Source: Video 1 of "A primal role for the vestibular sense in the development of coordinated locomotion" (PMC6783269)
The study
The authors measure the kinematics of spontaneous swimming in the vertical plane in zebrafish (Danio rerio) larvae between 4 days and 3 weeks post-fertilization. They ask how larvae use the body and the pectoral fins, and test the effects of fin amputation, of a mutation affecting inner-ear otoliths, and of cerebellar lesions.

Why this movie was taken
It is a high-magnification example of one freely swimming larva at 2 weeks post-fertilization, seen from the side, in a small glass tank (24 × 5 × 5 mm). It is a single greyscale panel with no fluorescent marker; illumination is infrared, both transmitted from behind and reflected from the front. No treatment is stated; the larva is presumably wild-type with intact fins. Supplemental videos were recorded at 60 Hz with 7 ms exposure, but the playback rate of this file is not stated. There is no clock or scale bar; mean body length at this age is about 5.6 mm in the study.

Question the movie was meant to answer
How do the larva's vertical position, direction of movement and body orientation change over time during spontaneous swimming?

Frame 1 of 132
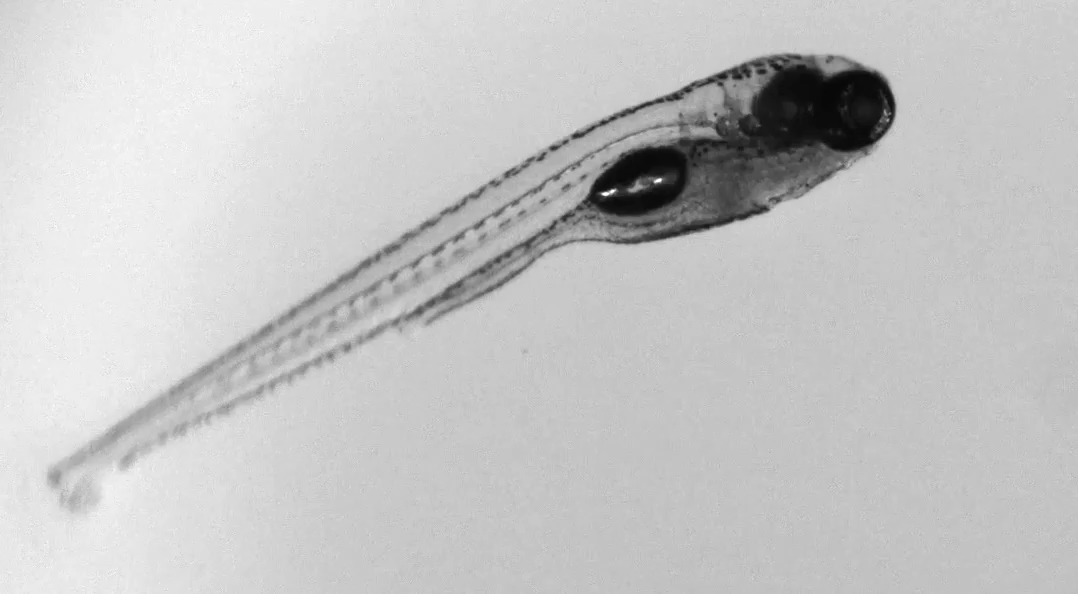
A two-week-old zebrafish larva must control both depth and posture, and here it holds a nose-up pitch of roughly 25°, with the head higher than the tail. Its gas-filled swim bladder, the dark, glinting oval under the front of the trunk, offsets the weight of denser tissue. Where that lift acts also matters for posture: in larval zebrafish the centre of buoyancy is known to lie behind the centre of mass, because the head is dense, so a resting larva tends to rotate nose-down (PMC13678715). Behind the eyes, two small rounded bodies are probably otoliths, the inner-ear stones whose load on hair cells reports tilt relative to gravity.

In larval zebrafish generally, hindbrain and spinal circuits drive short bouts of tail undulation separated by glides, with thrust directed roughly along the body. To climb, a larva can therefore pitch up and swim, and pectoral fins can add lift (PMC10592459). Vestibular and cerebellar circuits are candidates for coordinating the two; the study tests this by disrupting fins, otoliths and cerebellum.

The trunk is nearly straight, without a propulsive bend in the side view, although the two eyes are offset and the tail tip is defocused, so the body is slightly oblique to the camera. The pectoral fins cannot be resolved. One frame cannot tell a glide from active swimming; the next will show whether this larva rises along its axis.

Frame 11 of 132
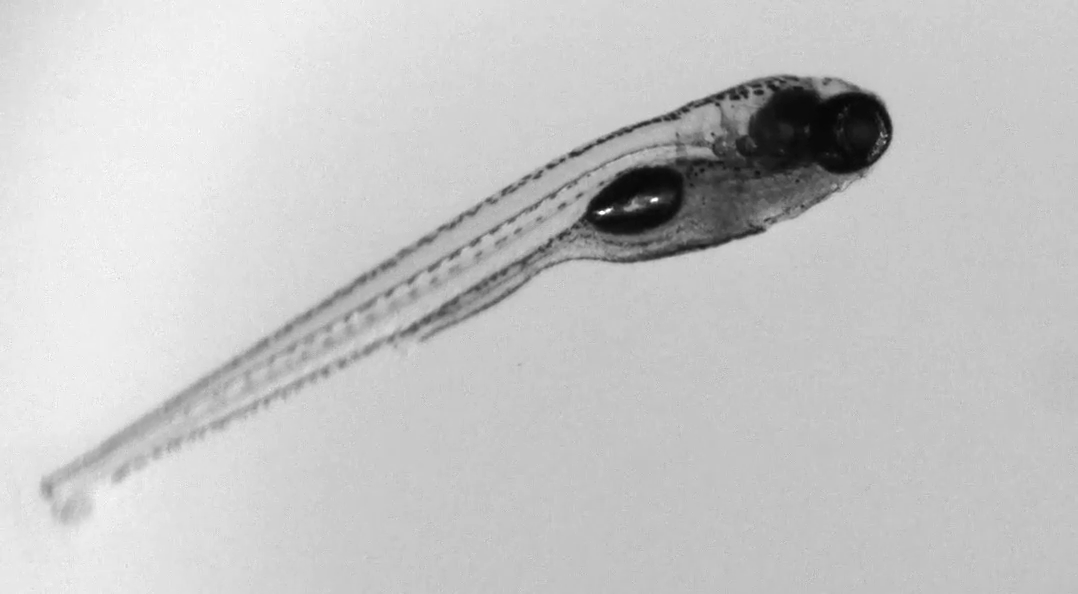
The larva is between swim bouts, drifting down passively while it keeps its nose-up posture. The whole animal sinks smoothly by about 2% of its body length and slips very slightly tailward, opposite to a climb along its axis. The trunk stays straight with no tail beat, and no fin stroke can be resolved, so this is not propelled movement.

Slight negative buoyancy would explain the descent, with the swim bladder offsetting most but not all of the body's weight. However, a speck in the water below drifts the same way by about three-quarters as much, so slow flow may account for much of it.

The head drops a little more than the tail, lowering pitch by somewhat under 1°. This fits the nose-down rotation that larval zebrafish are known to undergo between bouts, which swimming then corrects (PMC13678715). Otolith hair cells could sense this tilt, but no corrective movement is visible yet.

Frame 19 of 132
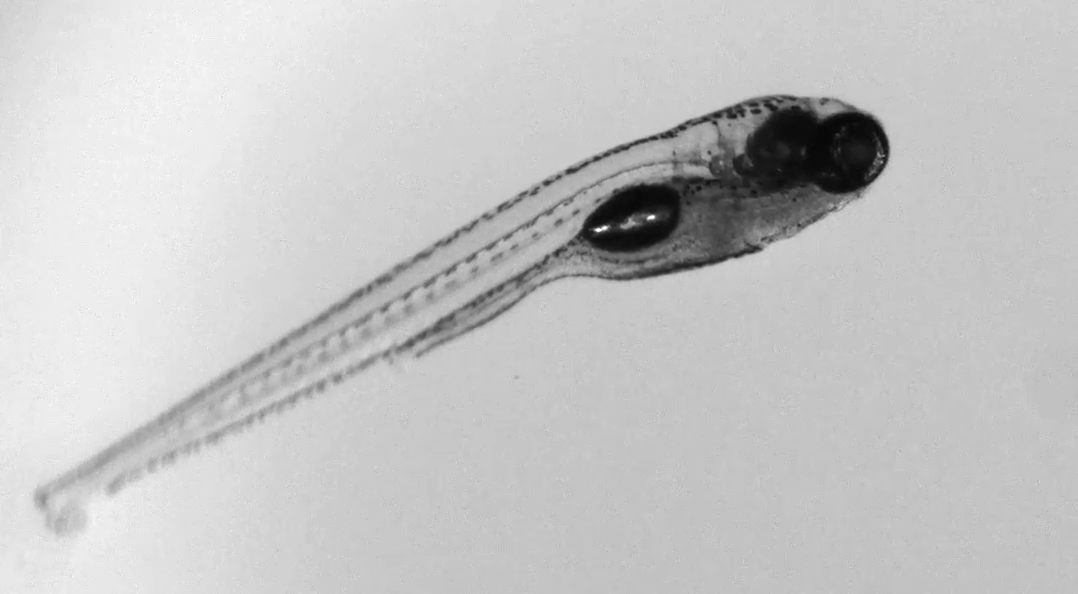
The larva is still between bouts, and its posture is slowly giving way: it sinks by about another 2% of body length while the nose tips down by roughly half a degree. The head drops furthest, the swim bladder less and the tail tip least, in small same-direction steps with a straight trunk and no resolvable tail or fin stroke. That pattern suits passive rotation better than steering.

The nearby speck descends about as far as the tail and slips tailward with it. The fixed background does not shift, so camera movement is unlikely and the water near the larva is probably moving too, either on its own or dragged along by the sinking animal. The extra fall of the head is harder to explain this way, although uneven flow could contribute.

Continued tipping strengthens the case for a nose-down torque, probably because the swim bladder's lift acts behind the centre of mass, with the dense head in front. Otolith signals could eventually trigger a corrective bout, but none is visible and the climb posture remains unused.

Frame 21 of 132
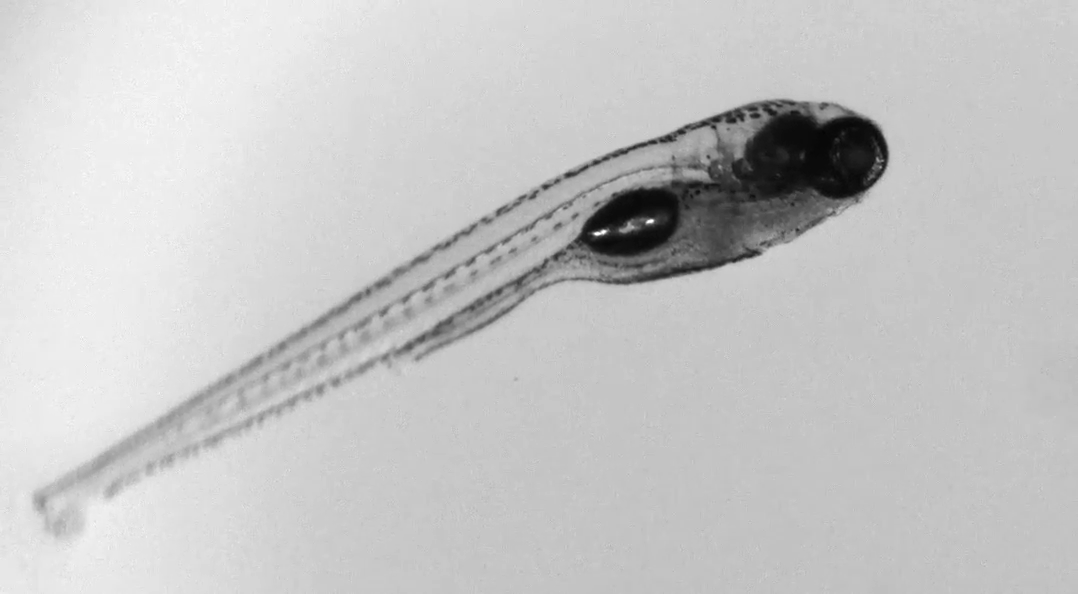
The larva is still coasting between bouts, and nothing new has begun. The body settles by roughly another 0.5% of its length in two small, similar steps, about the same rate per frame as before, so no thrust or added lift is yet slowing the descent. The trunk stays straight and the swim bladder keeps its outline. A tail bout would be expected to carry the animal forward along its axis, but the head makes no such advance.

The head again drops slightly more than the tail, but the difference is only about a tenth or two of a degree, too small on its own to confirm the nose-down torque. The speck nearby sinks by about half as much, over too short a time to be exact, so water movement remains a likely contributor. Any otolith-driven correction is therefore not yet visible, perhaps because the larva, still pitched well nose-up, has not reached whatever state triggers its next bout.

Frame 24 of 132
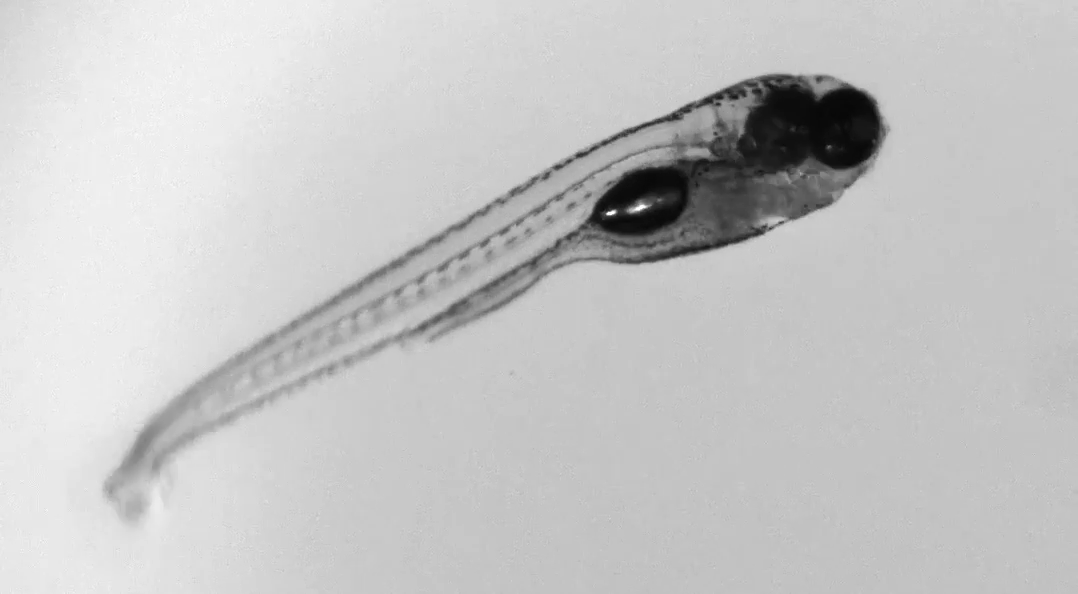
The larva ends its passive descent and starts a swim bout, which first lifts it and pushes it slightly back before carrying it forward. The tail end bends, straightens and bends again more sharply, as expected if spinal circuits are driving alternating contractions of left and right trunk muscle. The swim bladder rises by about 2% of body length, in growing steps. Over the first two of these it slips tailward by nearly 1%, and only in the last does it surge forward by about 2%. The nearby speck rises much less, so shared drift cannot explain the climb.

The first bend also swings the head sideways: in one step the head-to-swim-bladder distance shortens by several percent and the bright ring around the near eye disappears. The head rises more than the swim bladder, tipping the front nose-up by a degree or two. That would reverse the earlier sag and fits a correction guided by otolith signals, although the cause is not visible and the turn exaggerates the apparent pitch.

The rise is steeper than the body axis and begins while the body is being set back, which tail thrust alone would not readily give. Pectoral-fin lift could add to it, as in climbs of larval zebrafish generally (PMC10592459), but no fin stroke is resolved, and movement toward or away from the camera could hide forward travel.

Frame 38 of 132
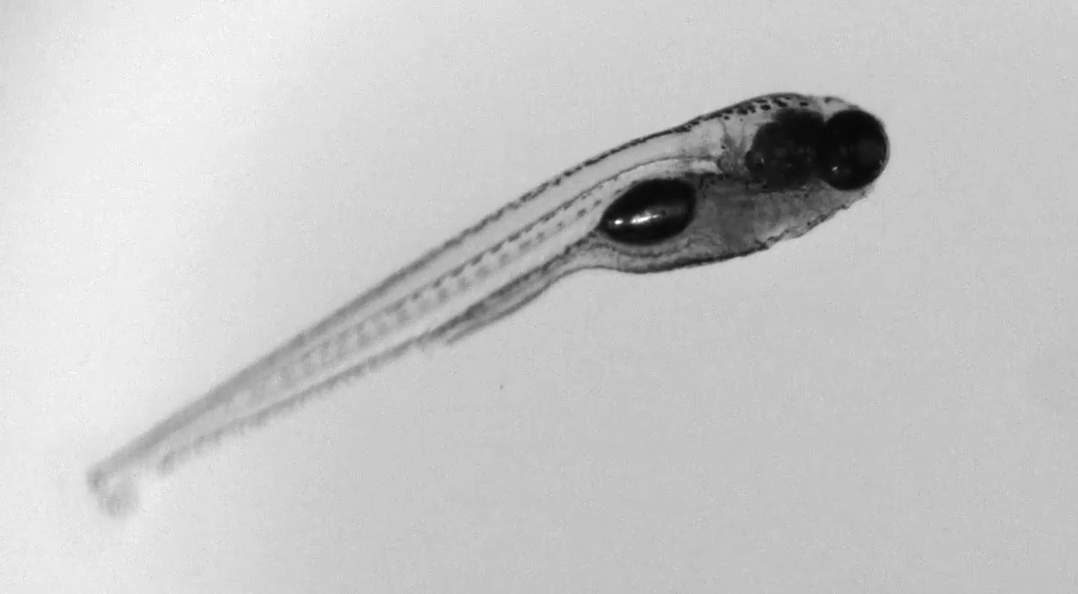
The larva's bout ends almost as soon as it starts, and it returns to passive sinking. The tail has straightened by frame 26 while the body moves forward and up by about another 1% of its length, consistent with the last of the tail thrust. Water drag probably stops this small animal quickly, because the climb stalls by about frame 29 with no further tail beat.

The swim bladder then sinks by roughly 2% of body length while the head falls further and the tail tip barely drops, lowering whole-body pitch by about 1°. The nearby speck also descends, so drift still contributes, but it cannot easily explain this rotation. Renewed tipping with a straight trunk supports a nose-down torque that swimming opposes only briefly. The front of the body loses its nose-up gain, so the apparent correction did not last, but the sideways turn does: the body appears about 5% shorter than before the bout and shortens further while coasting, as if it keeps turning slowly in yaw.

Below the gills, the throat deepens by about a fifth at frame 26, with bright streaks between the gill arches, and then recedes gradually. This fits the floor of the mouth and gill chamber dropping in a breathing or suction stroke. The glint on the swim bladder stays in place, so body roll is unlikely; folded fins could still contribute, as no fin stroke is resolved.

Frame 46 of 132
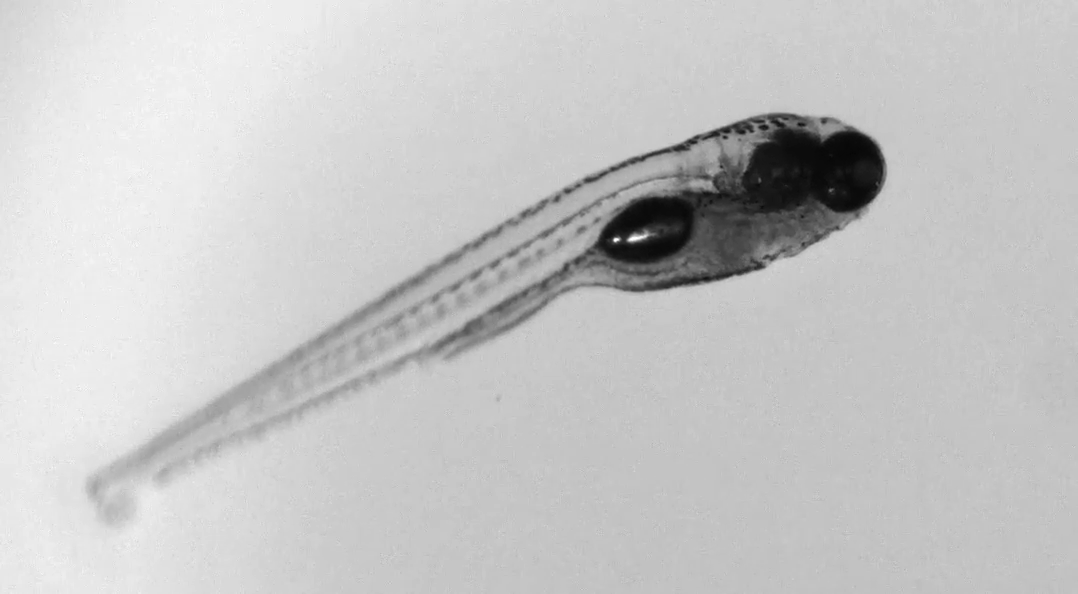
The larva stays in its passive phase, settling steadily and tipping nose-down with no sign of a second bout. The swim bladder drops by about another 2% of body length in small, even steps, much the same pace as before the bout. A steady rate is what you would expect if drag balances a slight excess weight over buoyancy, so the brief bout probably left the animal's density unchanged.

The head again falls furthest and the tail tip least, taking off a further half degree or so of pitch. The trunk stays straight, with no tail beat or resolvable fin stroke. The nearby speck sinks about as far as the tail, so only about a third of the swim bladder's descent stands out from shared drift.

This third run of same-direction tipping further favours a passive nose-down torque. Otolith hair cells probably register the slow tilt, but the larva, still over 20° nose-up, makes no visible correction.

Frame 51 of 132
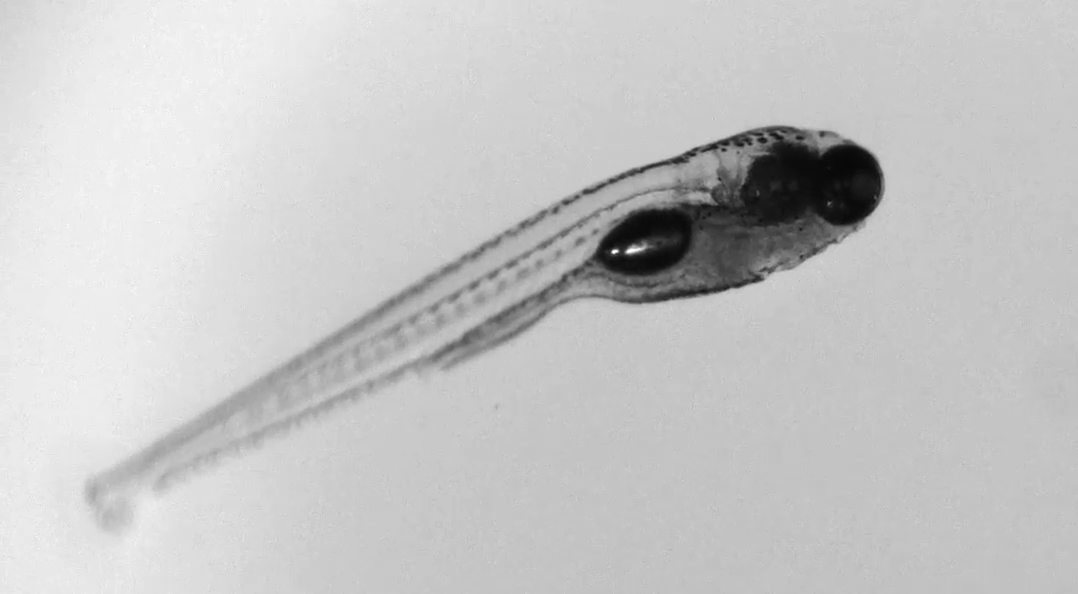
The larva remains in its passive phase, sinking and tipping nose-down without a second bout. The swim bladder drops by a little over 1% of body length in even steps, about the earlier rate per frame, and keeps its outline, so nothing suggests a change in buoyancy. The trunk stays straight, with no tail beat or resolvable fin stroke.

The head falls by slightly more than the swim bladder, but the tail tip by less than half as much, removing roughly another half degree of pitch. The tail also drops slightly less than the nearby speck. If the speck follows the water, the head is sinking through the water while the tail barely sinks or even lifts, which fits rotation better than shared drift.

Lift acting behind the centre of mass could cause this. Drag could add to it, because the slender tail probably resists sinking more, for its weight, than the dense head. Pitch remains just above 20°, with no visible correction.

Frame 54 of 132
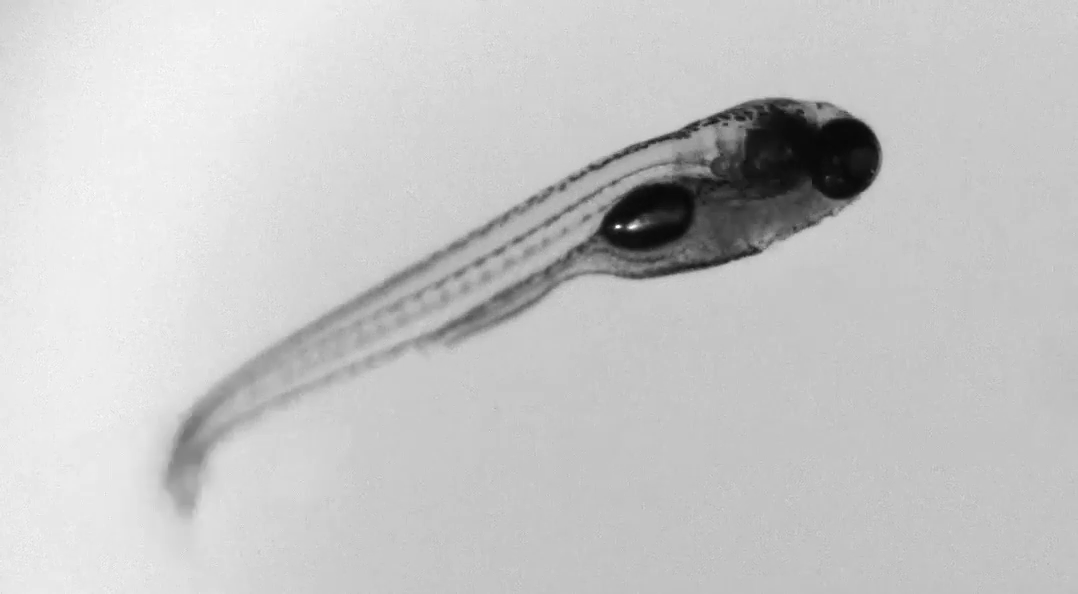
The larva breaks its passive phase with a second swim bout, rising before it makes clear forward progress. The swim bladder climbs by about 3% of body length in growing steps while the nearby speck stays almost still through frame 53, so the animal is propelling itself. The swim bladder first slips tailward by about 1%, then regains that distance by frame 54 as the tail end bends sharply, presumably through spinal drive to trunk muscle.

The head tips up relative to the trunk by about 2–3° by frame 53, then loses much of this as the tail bends. This again opposes the passive sag and could be an otolith-guided correction, but the head-to-swim-bladder distance also shortens, so sideways turning may distort it.

A repeated rise before the clearest forward step makes lift from the pectoral fins more plausible, probably alongside tail thrust. However, no fin stroke is resolved, and movement toward or away from the camera could hide early advance.

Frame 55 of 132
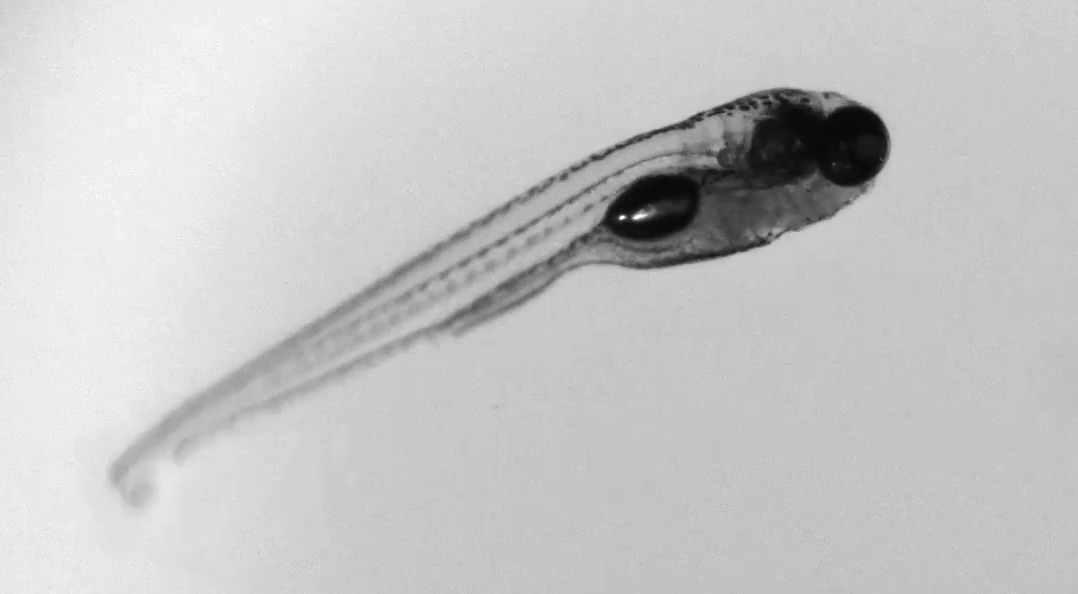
The larva releases its sharp tail bend and keeps climbing out of the second bout. The hindmost trunk, flexed a frame ago, has straightened, consistent with the contracted side relaxing and the other side pulling the tail back through the water. The small curl left at the very tip looks the same as in the resting larva before any bout, so it is probably the tail fin's outline seen obliquely rather than a bend travelling to the tip.

The swim bladder rises by about 1% of body length but advances by only half to two-thirds of that, so the larva now climbs at close to 60°, far steeper than its roughly 25° body axis. Tail thrust alone should carry it more nearly along that axis, so additional lift, probably from the pectoral fins, remains plausible, but no fin stroke is resolved.

The head rises slightly more than the swim bladder, tipping the front up by about half a degree. It also moves slightly farther ahead of the swim bladder, so unwinding of a sideways head turn could produce part of this apparent correction.

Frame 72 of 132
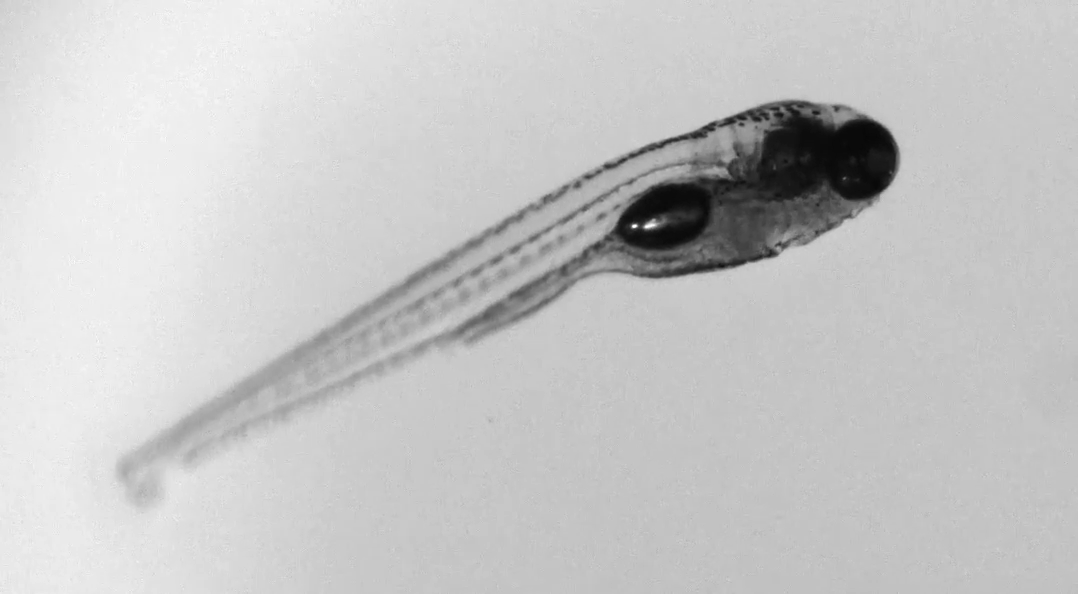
The larva gets only a short push from its second bout before it settles back into passive sinking. By frame 58 the swim bladder has advanced and risen by roughly another 1% of body length each. Forward travel then almost stops and the climb levels off by about frame 59, as expected if drag quickly absorbs the thrust.

From there to frame 72 the swim bladder falls by about 2% of body length, the head by more and the tail by much less, costing roughly 1° of pitch. The sinking speck explains part of the descent but not the rotation. The speck had stopped falling while the larva climbed and resumes its fall as the larva sinks again, so it probably moves in water that the larva itself disturbs and is not an independent measure of drift. This repeat of the first bout's aftermath fits a steady nose-down torque that each bout offsets only briefly.

The throat again deepens just after the tail beat, with bright streaks between the gill arches from about frame 56, and recedes over the next ten frames. A second, bout-locked expansion points to a mouth-floor or gill-chamber movement, since the swim bladder's glint shows no matching roll; no fin stroke is resolved.

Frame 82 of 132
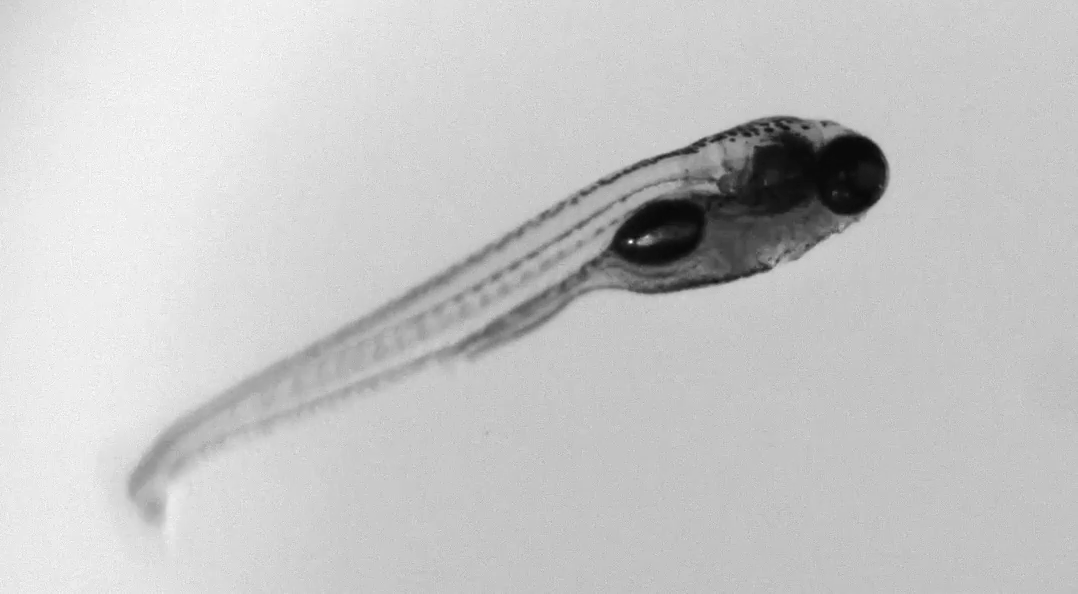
The larva ends a third passive descent by starting another bout, its tail bending before the body gains any clear height. Through frame 80 the trunk stays straight while the head and swim bladder sink by 1.5–2% of body length and the tail tip by much less, taking off a few tenths of a degree of pitch. The speck's fall matches most of the sinking but not the rotation, again favouring a passive nose-down torque.

By frame 82 the hindmost trunk flexes sharply, presumably through one-sided muscle contraction. The swim bladder slips tailward by about 0.5% of body length and the head by about 1%, which suggests recoil plus a sideways head turn. The head has stopped falling and just begins to lift, but the swim bladder has hardly risen, so tail bending alone has not yet produced clear lift.

The three bouts begin about 30 frames apart, at pitches in the 20s of degrees. Such regular spacing could reflect an internal rhythm or a posture threshold sensed by the otoliths; this movie cannot separate them.

